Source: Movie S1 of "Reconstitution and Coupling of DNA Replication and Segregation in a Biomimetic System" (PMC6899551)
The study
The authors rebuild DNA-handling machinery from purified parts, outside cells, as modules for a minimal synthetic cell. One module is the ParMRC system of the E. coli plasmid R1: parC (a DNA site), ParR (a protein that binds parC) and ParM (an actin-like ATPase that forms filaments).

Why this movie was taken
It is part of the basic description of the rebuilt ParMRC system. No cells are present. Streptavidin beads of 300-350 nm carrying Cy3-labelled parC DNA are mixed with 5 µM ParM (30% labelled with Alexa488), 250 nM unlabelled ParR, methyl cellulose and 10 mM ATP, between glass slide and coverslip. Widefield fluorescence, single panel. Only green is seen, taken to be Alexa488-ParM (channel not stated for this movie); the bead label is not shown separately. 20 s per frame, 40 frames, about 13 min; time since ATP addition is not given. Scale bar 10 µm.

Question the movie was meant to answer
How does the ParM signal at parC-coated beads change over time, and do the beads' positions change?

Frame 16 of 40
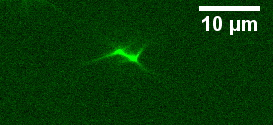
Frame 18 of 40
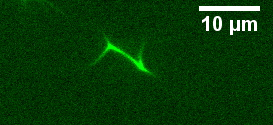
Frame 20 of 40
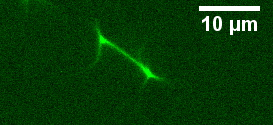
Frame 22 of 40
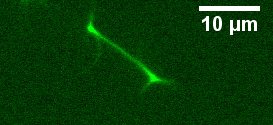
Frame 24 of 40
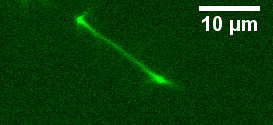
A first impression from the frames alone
Abandoned side arms may be natural position marks: their bases seem to stay still while the foci move ahead, favouring growth at the bead over transport of the link. Seen: the fork's backward branch starts at its focus (frames 16-17). By frames 19-21 its faint stub joins the link behind the focus, at roughly the same place in the field. The long arm on the other side likewise stays near its earlier place in frames 21-23 while its focus moves off. Inference: if the whole link moved outward with the focus, these junctions should move with it. A nearly fixed junction fits ParM insertion between the old bundle and the bead, with older ParM staying put. The notes treated growth and sliding as unresolved; these marks offer a test inside this movie. The stubs are faint, and a filament snagged in the medium could slip along the link.

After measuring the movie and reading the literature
Side arms left behind mark fixed positions
In one pair of DNA-coated beads pushed apart by a ParM filament bundle, three of four tracked side arms ended up at fixed places and faded there while the beads moved on; this fits growth at the beads but does not show that the bundle itself stays still.

The test that would settle the claim, marks on the link itself, is not possible in this movie, and the substitutes were inconclusive. What follows rests on one bead pair in one movie.

Two parC beads start as one aster and separate from about frame 15, joined by a ParM link. The first reader noticed side arms left behind and argued that this favours growth at the beads over outward transport of the link.

The observation holds for 3 of 4 arms tracked. The right fork's backward branch stays within 1.5 px in frames 17-23 while its focus advances 25 px, about 4 µm. A lower-right branch moves briefly with its focus, then stays put in frames 21-25. The long left arm travels with its bead until frame 20 and then stops, with a small inward drift, in frames 21-23. The fourth, upper-left, follows its moving bead. In frames 18-23 the right stub is sharpest in the lab frame; in frames 20-23 the lab and stretch frames are tied. The arms fade where they lie.

The inference is only partly supported. No arm moved outward after release, which argues against arms fixed to an outward-moving link. But an arm held in methyl cellulose would give a fixed crossing even if the link slid past. The fixed bend of the late link has the same weakness. Total link signal rises with length, so ParM is added, but this does not say where. Link brightness first seemed to follow distance from the bead, against a static ageing bundle. Splitting the two sides removed that preference, because age and distance correlate at 0.98. It counts for neither model.

My best explanation remains insertion at the bead ends with older ParM nearly at rest, about 60%, mostly on prior knowledge. Slip past gel-held arms is the main rival, 25%. Bleached bars on the link would decide.

The paper shows what appears to be the same event in Figure 2F, but neither text nor supplements discuss the arms' fate. Figure and movie timing disagree about threefold, so speeds are unsafe though positions are not. The nearest paper opened states that ParRC binds one filament end and that antiparallel filaments form the spindle. The closest bead study, Garner 2007, could not be opened. Three other movies gave no testable repeat. What is left as new is a small natural-mark reading of known biology.

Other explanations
(a) Arms held by gel or glass while link ParM slides outward past them: about 25%. For: only the crossing need look fixed; a bundle moving along its own path would keep the bend; brightness does not exclude it. Against: total link signal rises, so growth is needed as well.
(b) Arm still attached to its bead and zipped along the link, the fork being its free tail: about 10%. A constant-length arm is disfavoured: focus-to-fork distance grew from 3 to 29 px while the tail stayed in place. An arm that also lengthens at the bead remains possible, and is itself bead-end insertion.
(c) Uniform stretch or thinning: about 5%. For: mid-link brightness falls as length to the power -0.96, and the right stub in frames 20-23 is tied. Against: exponential loss fits slightly better (0.052 vs 0.067), and the lower-right and left marks do not move outward.
(d) Drift, lag or splicing: <1%.

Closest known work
Nearest opened: PMC3794156. Same R1 ParM; states ParRC binds only one filament end and antiparallel ParM filaments form the bipolar spindle, citing Gayathri 2012. Differs: structure, no side arms or position marks.
PMC5539076 (opened): says ParM stabilised by ParR-parC elongates in both directions, pushing plasmids apart, citing Garner 2007; its own data are on another protein, AlpC.
PMC4911067 (opened): bleaching of pSK41 ParM in cells; a different ParM, no beads.
PMC11164925 (opened) and PMC6599009 (opened): ParMRC in vesicles and another ParM's structure; no position marks in the passages read.
Not available: Garner 2007 PMC2851738 and Gayathri 2012 PMC3694215. From memory, unverified: Garner used bleached marks on bead spindles to place growth at the beads.
Left as new: only that left-behind side arms can be read as natural position marks, in one event.

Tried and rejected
Drift or splicing. Junctions co-moving with foci after release. Constant-length zipped arm. Link speckles as internal marks: none trackable. Brightness versus age or distance: pooled fit favoured distance, but splitting by side and masking glare up to 28 px gave no consistent winner. Repeats in s003, s004, s007: none testable. ParM at the field edge: its signal changes when the left focus arrives, so no independent mark.

